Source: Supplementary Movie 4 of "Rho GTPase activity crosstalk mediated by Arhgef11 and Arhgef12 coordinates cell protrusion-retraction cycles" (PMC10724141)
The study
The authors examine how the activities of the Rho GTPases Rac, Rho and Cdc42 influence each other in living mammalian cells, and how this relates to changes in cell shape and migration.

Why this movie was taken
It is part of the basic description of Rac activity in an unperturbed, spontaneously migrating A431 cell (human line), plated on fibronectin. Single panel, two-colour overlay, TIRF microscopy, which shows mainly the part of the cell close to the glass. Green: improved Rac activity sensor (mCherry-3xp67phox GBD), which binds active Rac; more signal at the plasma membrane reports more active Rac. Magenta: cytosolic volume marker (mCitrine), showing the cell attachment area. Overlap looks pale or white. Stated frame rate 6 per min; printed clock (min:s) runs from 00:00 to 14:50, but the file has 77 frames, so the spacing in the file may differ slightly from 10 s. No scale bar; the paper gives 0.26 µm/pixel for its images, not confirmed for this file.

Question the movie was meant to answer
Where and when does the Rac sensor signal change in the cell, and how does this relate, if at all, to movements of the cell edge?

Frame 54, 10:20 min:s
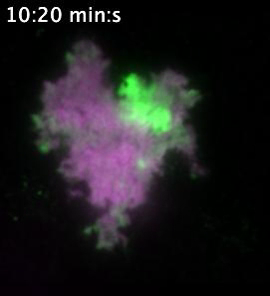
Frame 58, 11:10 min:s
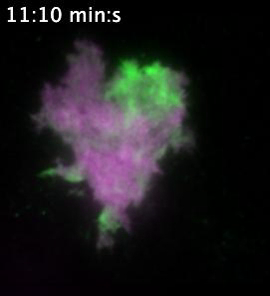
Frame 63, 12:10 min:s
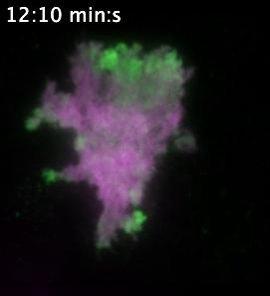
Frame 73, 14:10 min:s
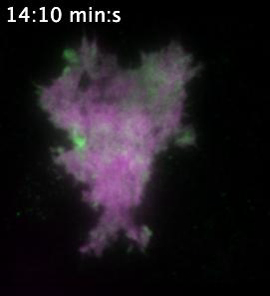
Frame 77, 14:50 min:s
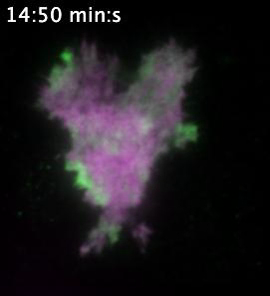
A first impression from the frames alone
The two rear prongs seem to take turns firing Rac. Seen: once the rear has forked, the sensor-rich prong seems to alternate. The arm-side prong fires at 12:10-12:40, the far-flank prong at 13:10, the arm-side one weakly at 13:30, the far-flank tip at 13:50, the arm-side one at 14:10-14:20 and the far-flank one at 14:50. The quiet prong is often volume-marker-rich. The notes record only the last switch. Inference: two small sites sharing a narrow neck may compete for a limited pool (Rac, an exchange factor or membrane) or be coupled by tension, so one fires while the other is inhibited. A few switches, some weak, could still be chance.

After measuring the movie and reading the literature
Two tail prongs swap Rac, coupling unproven
In the last minutes of one movie of one cell, the Rac signal moves from one small tail prong to the other and back, but most of the later claimed switches are too weak to count and two independently flickering spots could explain it.

First, what is missing. The claim of coupling needs more forked cells and light activation of one prong; neither exists here. In the two other movies opened, no comparable fork was found (Movie 3, Rac; Movie 6, Arhgef11). Everything below is one cell.

At the end of the movie the rear of this A431 cell splits into two prongs. Of the five switches the first reader lists, one is clear: at 12:10-12:30 the arm-side prong is sensor-rich (ratio 1.2-1.4 against 0.75-1.0), at 12:40 they are level, and at 12:50 the far-flank prong leads (1.25 against 0.75). A swap the reader did not list, far-flank to arm-side at 11:30-11:50, is also clear, with both active at 11:40. After 13:20 both prongs are mostly quiet and arm-side leads are 1-10%; the far-flank side brightens again at 14:50. The volume marker hardly changes (3-9%) while the sensor varies by 16-29%, so this is sensor signal, not thickness.

Whether the prongs influence each other cannot be told. For coupling: detrended traces are anticorrelated (-0.42 to -0.72), neighbouring edge sites usually rise together and only 1-3% are as negative, and from 11:10 none of 19 shifted traces is as negative in p90. Area changes of the prongs correlate at -0.45 (p 0.06). Against: undetrended correlations are near zero; shift and phase tests on the reader's window give 0.06-0.12; the overlap of active states is no lower than 32% of shifts; in 14 of 21 windows another nearby pair is at least as low as -0.55; and each prong's Rac tracks its own growth (about 0.4) but not the other's. The pair was noticed because it alternated. A moderate real coupling would often be missed. I withdrew my own earlier counter-evidence from 9:40-10:10, since one of those patches was not a prong.

My reading (inference, 62%) is two local self-limiting Rac bursts out of step. Competition or tension is the main rival (25%); a moving patch is weaker, as the lag is symmetric.

The paper relates Rac to velocity at the same edge position and does not mention or plot the prongs. Competing, alternating protrusions are known: Rac sites in HL-60 cells (PMC10553818), melanoma lamellipodia (PMC5436877) and Dictyostelium pseudopods (PMC3310873). Only the rear-fork location would be new.

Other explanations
(1) Competition for a shared Rac, GEF or membrane pool, or tension coupling: about 25%. For: two clean swaps, 1 co-active frame among 12 active frames, detrended r -0.42 to -0.72, area changes -0.45, bursts in one prong starting as the other fades. Against: co-activity at 11:40; only weak signal in either prong from 13:20 to 14:40, so silence in one does not make the other fire; no effect of one prong's Rac on the other's growth; overlap no lower than shifted states (32%). Power is low: real alternation with noise equal to signal reaches r <= -0.61 in 34% of simulations. No test separates pool from tension.
(2) One Rac patch or wave moving round the rear edge: about 8%. Redone lagged correlation is negative around zero lag and positive at about +/-40-50 s on both sides, so no direction is favoured (this replaces the lag in a check, whose masks mixed the two sites). No continuous bridge is seen; at 12:50 the left burst starts on its outer edge.
(3) Thickness, focus, bleaching or display artefact: about 3%. Against: steady volume marker, flat background, no saturation.

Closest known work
Nearest: PMC10553818 (opened, keyword passages). HL-60 cells with two optogenetic PI3K spots show mutually exclusive Rac left/right, and 48% reverse at +/-45 degrees. Same: two Rac sites in one cell taking turns. Differs: induced, at the front, other cell type.
PMC5436877 (opened, keyword passages): melanoma lamellipodia oscillating out of phase, modelled by competition for shared Rac and Rho. Same: antiphase protrusions and the pool idea. Differs: opposite cell ends, PI3K hot spots as readout, modelling.
PMC3310873 (opened, keyword passages): Dictyostelium pseudopods alternate left/right, excitable cortex with global inhibition and memory. Same pattern; differs in organism and front location.
Not opened: PMC2920832 (abstract), PMC4900667 (tension), PMC7380942 and PMC8942371 (Rac/Rho cycles).
Seven searches returned no report of rear prongs alternating Rac. What would remain new is only the place: two small prongs on a forked rear, spontaneous, in A431.

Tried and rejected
Volume as driver of the ratio: rejected. Saturation, background drift, duplicate frames: rejected. Mask dependence: f61-77 result holds in split masks and nine disc placements; fixed dividing line f65-77 gives detrended p90 r -0.53, raw +0.15. Withdrawn from my first draft: coincidence of two prongs at 9:40-10:10, the f51-60 (+0.47) and f51-77 (-0.03) correlations, and the lag of 50 s, because the f51-60 masks assigned neck/body and far-flank signal to R. Sensitivity: the traces recover the known within-prong Rac-protrusion link (r about 0.4), and strong simulated alternation is detected (power 1.00 at low noise, 0.66 at 0.7, 0.34 at noise equal to signal). Could not be run: other forked Rac cells, and activation of one prong.

